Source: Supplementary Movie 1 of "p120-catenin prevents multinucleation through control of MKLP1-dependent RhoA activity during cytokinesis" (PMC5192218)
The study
The authors ask whether p120-catenin, a protein known for its role in cadherin-based cell-cell adhesion, also has a part in cell division. They use cultured cancer cells carrying a doxycycline-inducible shRNA against p120 (p120-iKD) and compare cells with and without doxycycline.

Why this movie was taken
It is the untreated half of a high-magnification pair following division of human U2OS p120-iKD cells; without doxycycline the shRNA is not induced. Single panel, merge of DIC (grey; cell outline and surface) and H2B-mCherry (red; histone, marks chromosomes and nuclei). 100X, live imaging. The printed clock runs from 00:00 to 00:44 over 23 frames, most likely hours:minutes, so about 2 min per frame (units not stated). Scale bar 10 µm.

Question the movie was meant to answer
How do the cell outline and the chromosomes behave over time as this cell goes through division?

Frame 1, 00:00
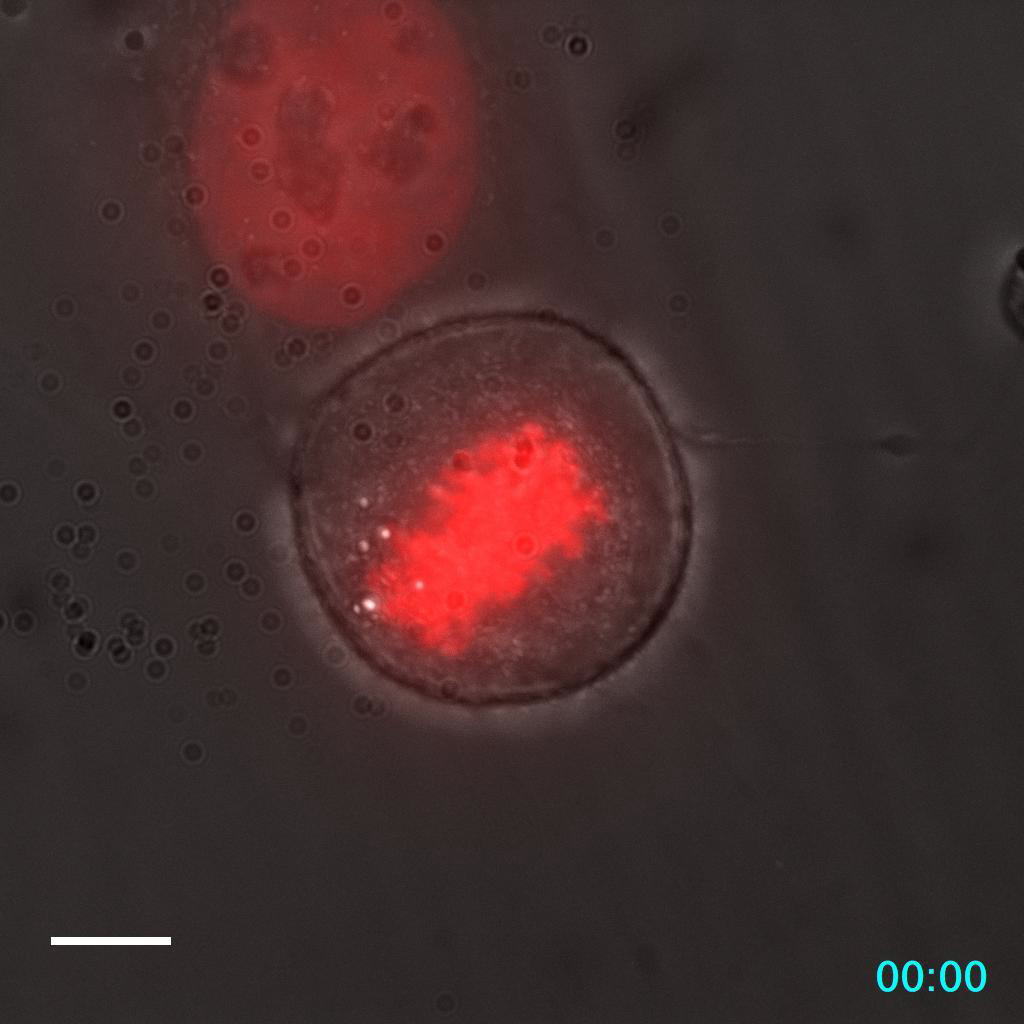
This U2OS cell has entered mitosis and is gathering its chromosomes at the spindle equator, at late prometaphase or early metaphase. H2B-mCherry marks condensed chromatin in a broad band, roughly 10 µm thick with ragged edges, so the plate is either still tightening or partly tilted toward the viewer. The spindle itself is unlabelled, but its poles should lie on either side of the band, which predicts a cleavage plane along the band's long axis. The cell has rounded to about 33 µm across with a smooth, bleb-free edge, as expected when actomyosin tension in the cortex balances internal pressure. A thin process still runs from one side, probably a retraction fibre left as the cell pulled in. The neighbour is in interphase: its histone signal is dim and diffuse, interrupted by nucleoli.

Normally, once all kinetochores are attached, the checkpoint releases the APC/C, cohesin is cut and sister chromatids separate. The spindle then directs RhoA to the equator, where an actomyosin ring furrows the cell while the poles stay comparatively relaxed. p120-catenin, besides stabilising cadherins, can regulate Rho GTPases, so losing it could plausibly disturb this cortical control. If this is the untreated cell, p120 should be present, and its division provides the baseline.

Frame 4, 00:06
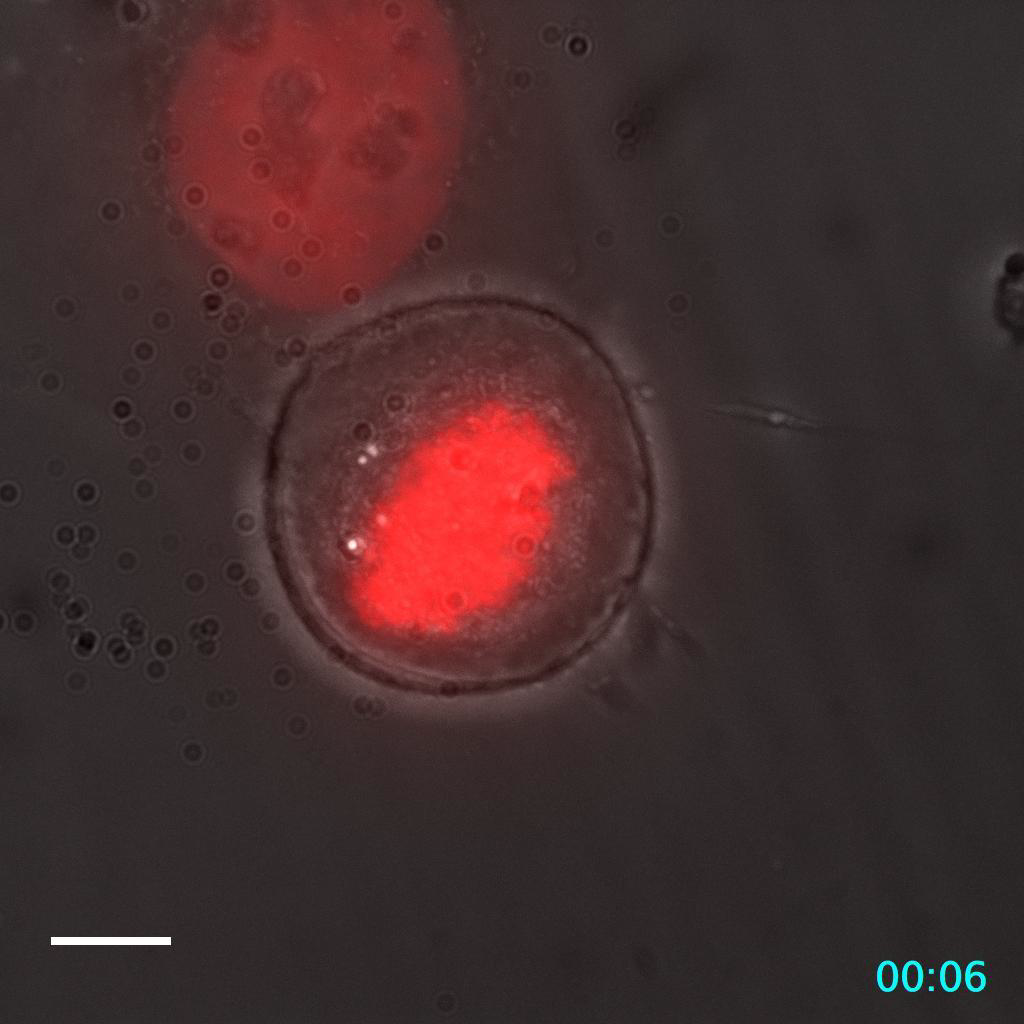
The cell is still in metaphase or just at its exit: chromatin remains one continuous mass, with no gap between sister sets, no elongation of the cell and no furrow. The spindle is probably reorienting. The H2B-mCherry band turned about 9° in plane by 00:02, then widened across its short axis from about 10 to 12 µm between 00:02 and 00:04 and stayed there, while its length changed by only about 1 µm and its edges became less ragged. Tilt, driven by dynein pulling on astral microtubules at the cortex, would show the plate more face-on. Sisters just starting to part while overlapping in projection would look similar, and only a visible gap would settle it.

The cortex stays smooth and round, so it is still evenly tensed. The bead on the retraction fibre moved inward within the first two minutes, then stayed put while the cell body shifted 2-3 µm away and fine fibres appeared along that same flank. The cell is probably adjusting its remaining substrate attachments. The neighbour's nucleus shifted the same way, but a body fixed elsewhere in the dish moved only about 0.5 µm, so stage drift explains little of this.

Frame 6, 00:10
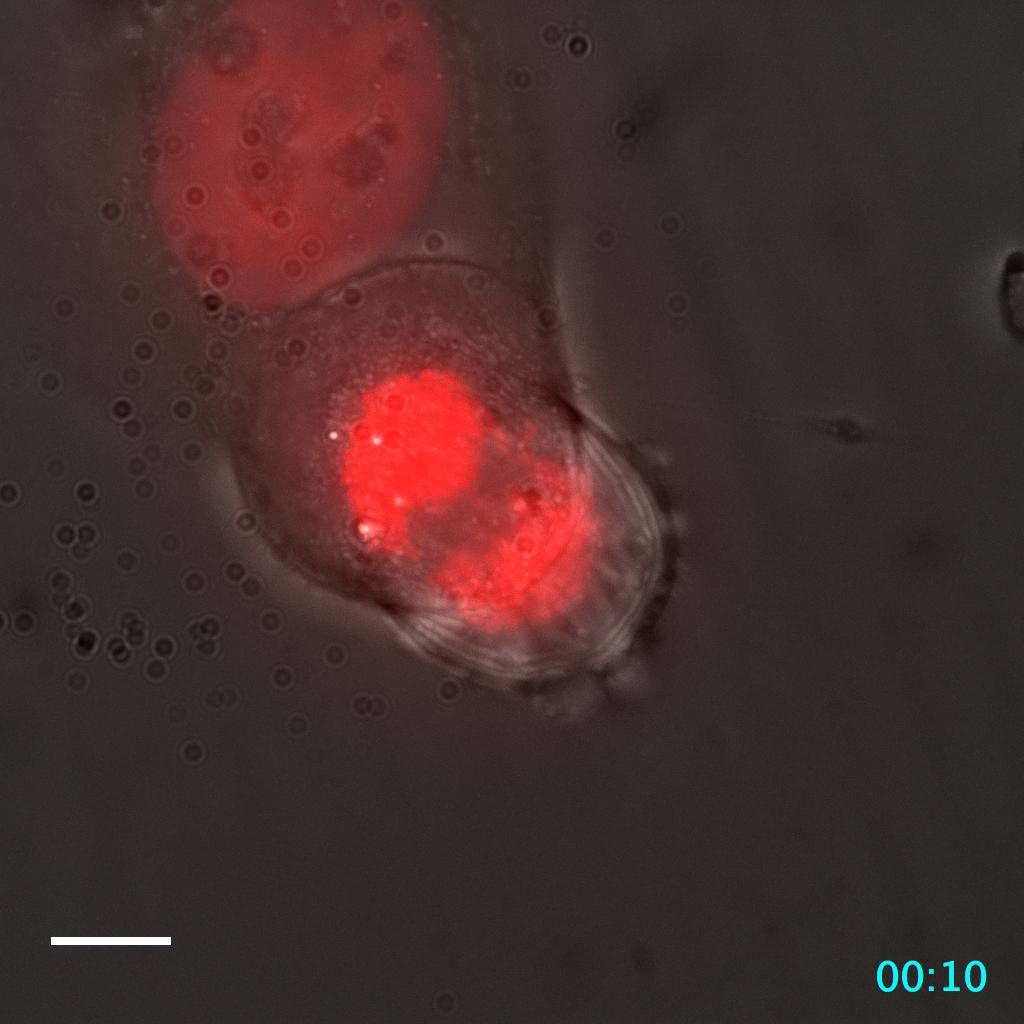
The cell has entered anaphase and is already furrowing. Sister chromatids must have lost cohesion, and the H2B-mCherry signal is now two masses about 12 µm apart, centre to centre. At 00:08 it was one rounder, mottled mass, so separation became visible within the last two minutes. That rounding may have been early anaphase seen obliquely, so I would no longer ascribe all the earlier widening to spindle tilt. Tilt still likely contributes: one forming daughter is less sharp and ringed by fringes, as if its surface lies at a different height. Faint chromatin between the sets may be trailing arms or blur.

The cell has lengthened to roughly 43 µm while its equator narrowed to about 23 µm, indented on both sides between the sister sets, in the predicted plane. This is probably RhoA-driven actomyosin contraction, directed by the anaphase spindle. Small blebs on the pole of the less sharp daughter suggest local pressure release, although retraction-fibre remnants there could contribute; the opposite pole remains smooth.

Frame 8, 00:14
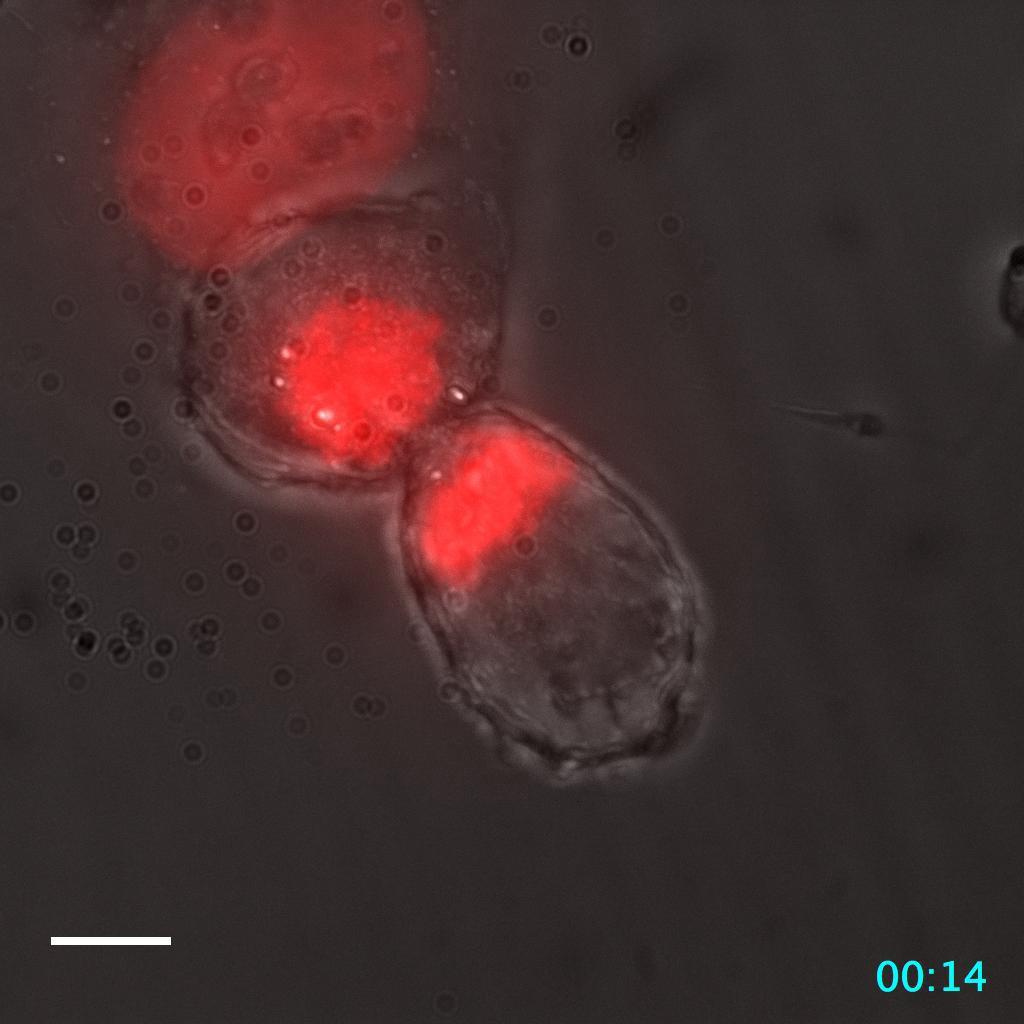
The cell has moved through late anaphase, probably into early telophase, and its contractile ring has cut most of the way through. The furrow narrowed from about 23 to 9 µm in four minutes, consistent with sustained RhoA-driven myosin contraction. Sister sets parted more slowly, from 12 to about 15 µm, and no H2B-mCherry strand is visible across the neck, so the faint material there earlier was probably trailing arms or blur.

The distal daughter was round and fringed at 00:12, then became sharp and about 32 µm long by 00:14. It probably swung down toward the substrate and stretched, which supports spindle tilt. Its chromatin looks edge-on, its sister's face-on. Both outer edges are slightly ruffled, with no large blebs, so polar cortex remains stable.

By 00:12 the proximal daughter already shows a thin, smooth-edged sheet several micrometres wide, beyond its rounded edge on the flank nearest the neighbour. This is probably a lamella, so re-spreading there seems to begin before the furrow closes. The neighbour's nucleus shifted about 3 µm away while a fixed body elsewhere stayed within about 0.5 µm, suggesting that the elongating pair pushes it.

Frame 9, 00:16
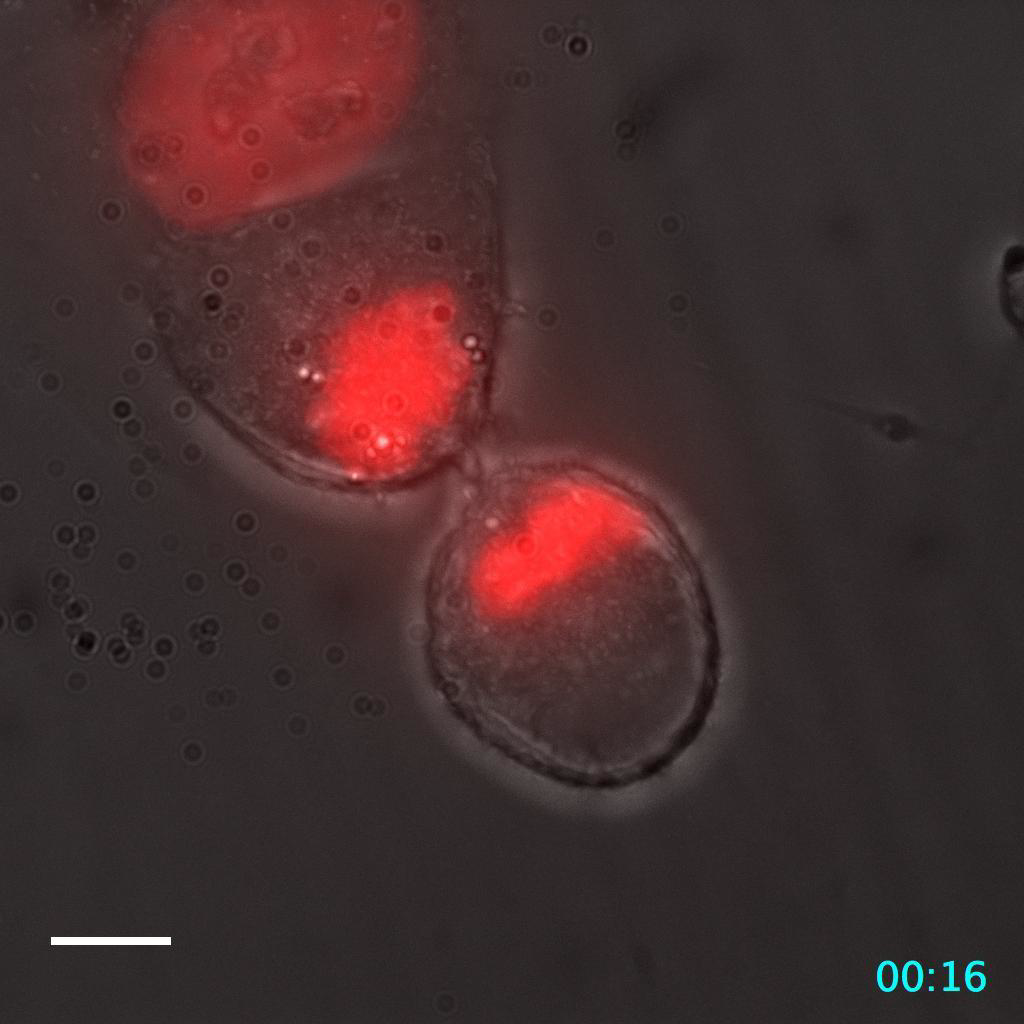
The contractile ring has nearly finished ingressing: the neck narrowed from about 9 to 2-3 µm in two minutes, leaving a short, thin bridge. Such a bridge would normally hold compacted spindle microtubules maturing into a midbody, though neither is labelled here. No H2B-mCherry signal is visible in it, so segregation appears clean. The sister sets moved from about 15 to 19 µm apart as the daughters separated, but both remain compact and near the bridge, consistent with telophase before obvious decondensation.

The distal daughter shortened from about 32 to 28 µm, rounded and lost its ruffles, so its stretch at 00:14 was transient rather than the start of lasting spreading. Its cortex probably regained even tension once the furrow closed.

The proximal daughter instead broadened toward the neighbour, and granular cytoplasm now fills the flank where only a thin sheet lay before. Its arched edge has flattened into a nearly straight pale line, which still marks the boundary with the neighbour. It is probably flattening against or partly beneath that cell. The neighbour's nucleus retreated again, its near edge by about 3-4 µm.

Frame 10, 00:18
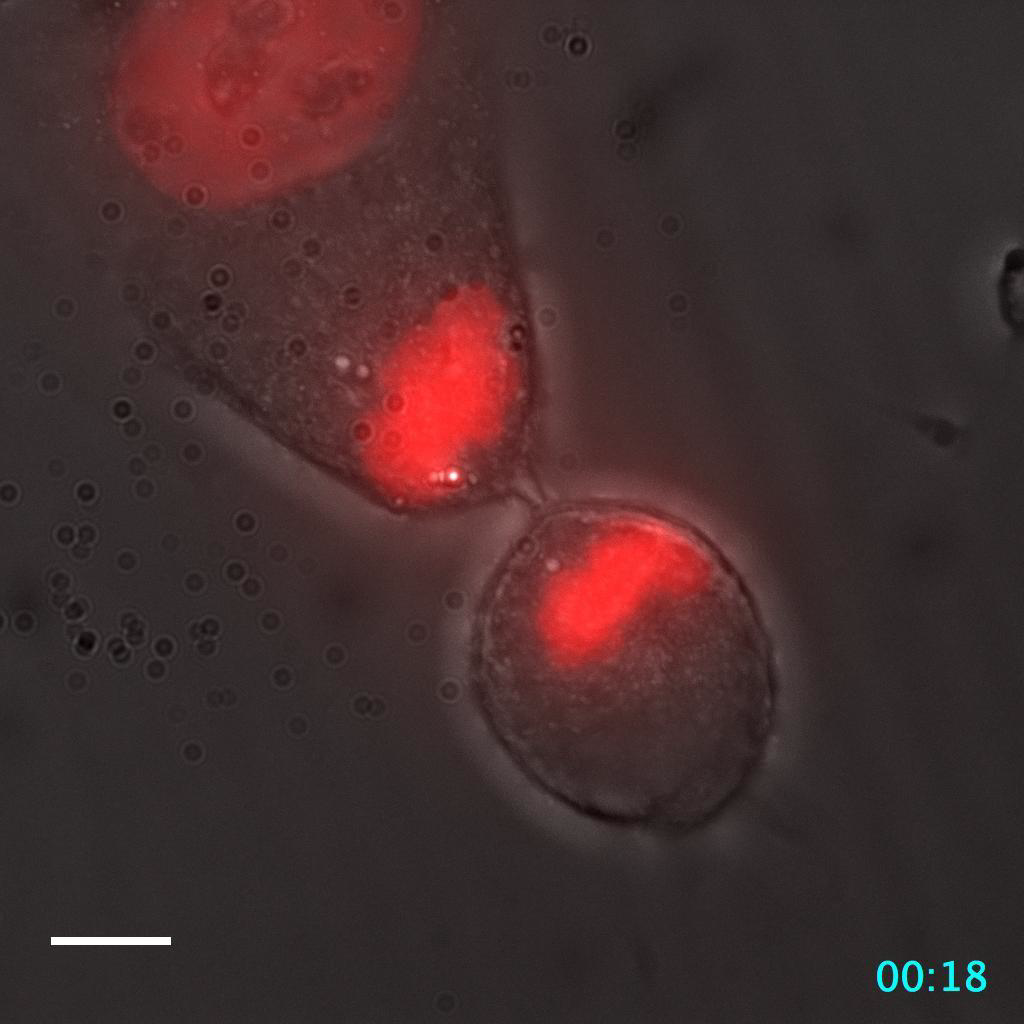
The daughters have entered a slower phase of cytokinesis: the furrow is nearly closed, and they now pull apart while still tethered. The bridge remains short and about 1–2 µm wide, with no H2B-mCherry signal in it. The sister sets parted only from about 20 to 22 µm, half the previous step, so most of the change is shared movement. The distal daughter moved roughly 5 µm outward, and the proximal daughter followed, its rounded end becoming a straight-sided taper aimed at the bridge. That shape suggests tension through the bridge, probably from the distal daughter pulling on its substrate; a faint fringe beyond its outer pole could be a new adhesion or an old fibre. Pushing by the proximal daughter or neighbour would favour a blunt end.

The proximal chromatin has become longer and narrower, probably turning toward edge-on, while its sister curves along the cortex. Both remain bright and compact. The retraction-fibre bead moved about 3.5 µm away from the cells, perhaps because its tether slackened or released.

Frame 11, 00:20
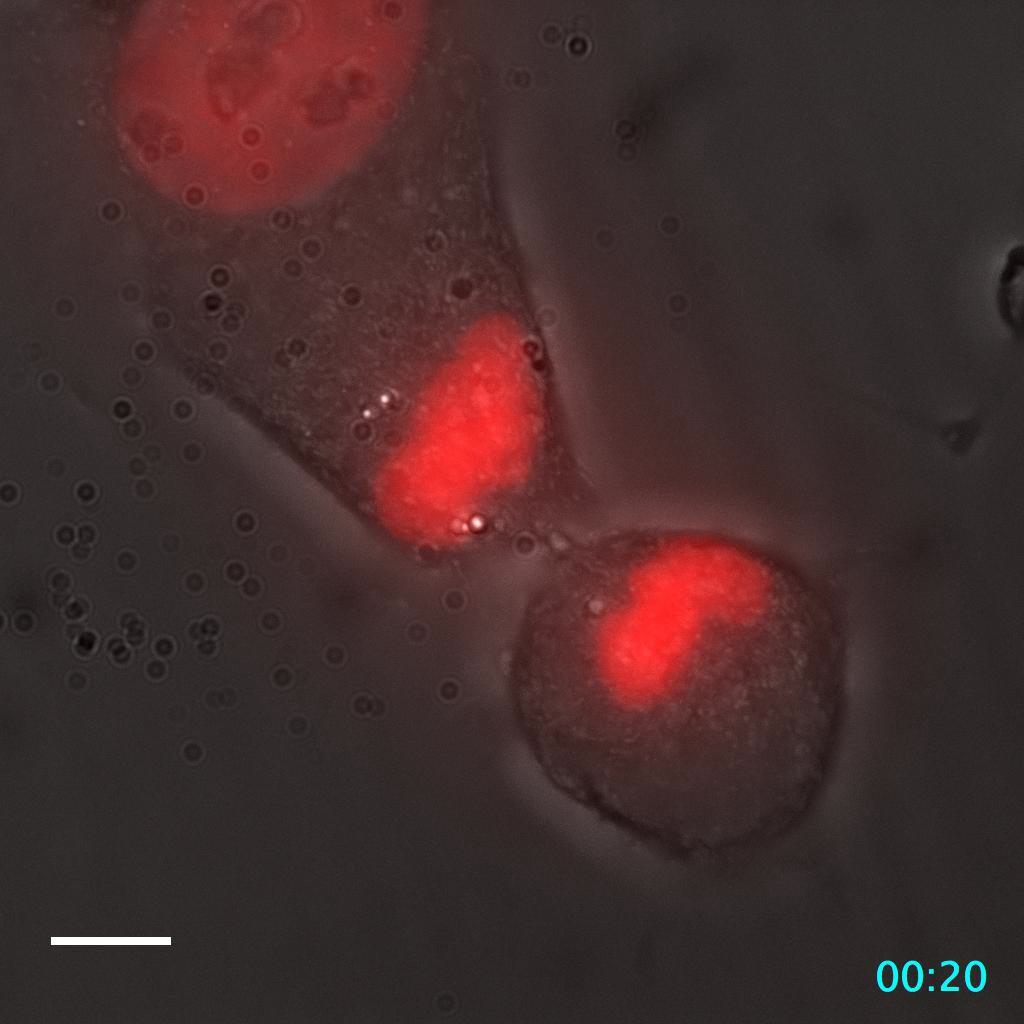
The daughters are beginning to re-spread while still joined, as expected when mitotic rounding is reversed and substrate adhesions rebuild. The distal daughter widened from about 25 to 28 µm, its smooth circular outline becoming more angular and ruffled; its softer edge probably reflects a thinner margin, though defocus could contribute. It moved about 5 µm, mostly sideways, toward a flank where a faint fibre now extends, perhaps offering traction.

The proximal daughter followed by about 4 µm, granules and chromatin together, while the neighbour's nucleus barely moved. That fits pulling better than pushing. The sister sets gained only about 1.5 µm of separation. Both chromatin masses have just begun to enlarge in outline, the distal one by about 15%, which may be the first decondensation, although rotation could also do this.

A small oval, refractile body now sits in the bridge, where none stood out at 00:18. It could be a maturing midbody, though no marker tests this. Beside it a thin, sloping sheet from the proximal daughter, probably a lamella, reaches toward its sister. Furrow regression is unlikely while the daughters are still moving apart and no chromatin enters the bridge.

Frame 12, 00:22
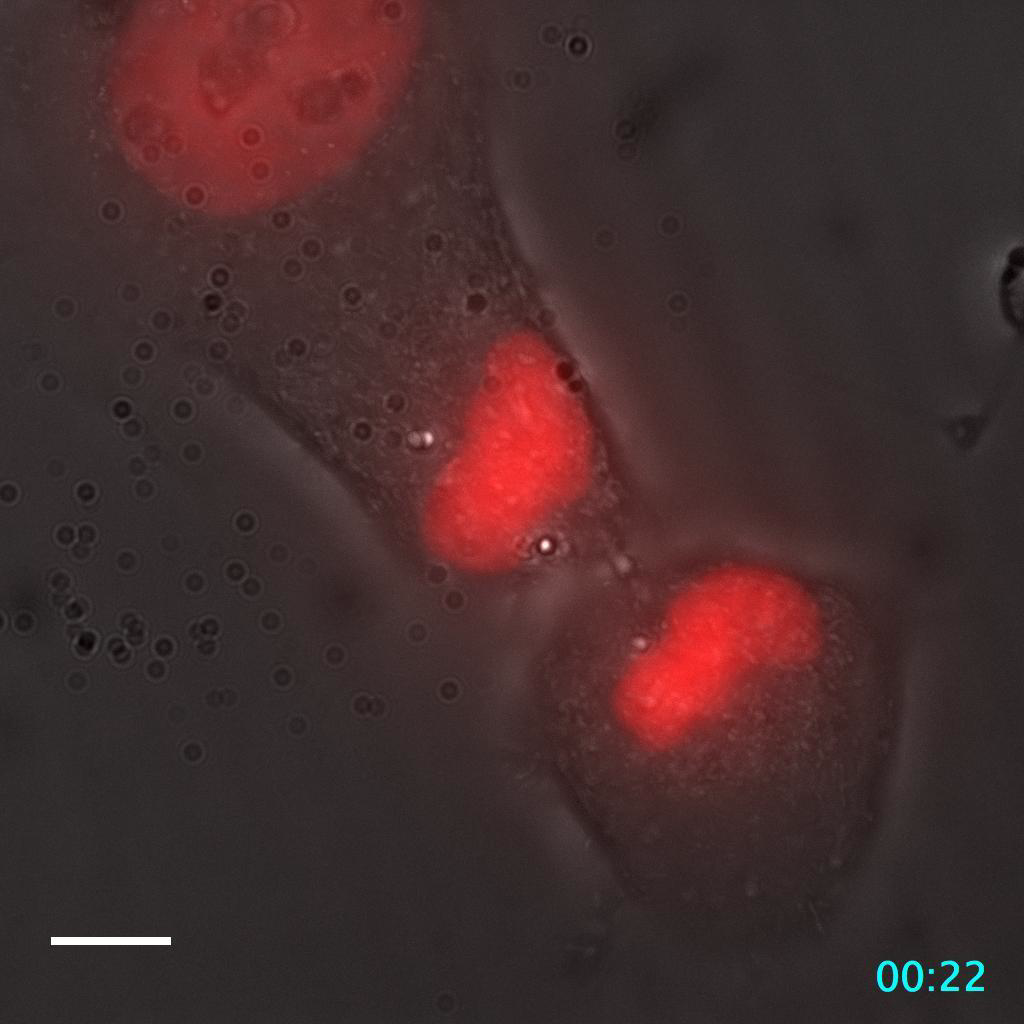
The daughters are re-spreading and starting to rebuild interphase nuclei. The distal daughter lengthened from about 28 to 31 µm, and its far edge faded into a thin, ragged margin with fine projections. It has probably flattened onto new adhesions at that end, although a small focus change may add to the softening.

Both sister chromatin masses enlarged, and their H2B-mCherry signal became smoother-edged and slightly less intense. The proximal mass broadened by just under 1 µm, while the distal one mainly lengthened, by about 2 µm, and gained about a fifth in outline area. That fits early decondensation inside a re-forming envelope (unlabelled here), though rotation could contribute.

The masses remain about 23 µm apart, so separation has stalled while both travelled 4-5 µm away from the neighbour's nearly stationary nucleus. The distal daughter's traction may tow its sister, but the proximal daughter keeps pace and may now be crawling too. The small refractile body stays at the neck and travelled with the pair, as a midbody would, though a granule is not excluded. The outline is still deeply notched on both sides of that neck, so nothing indicates furrow regression.

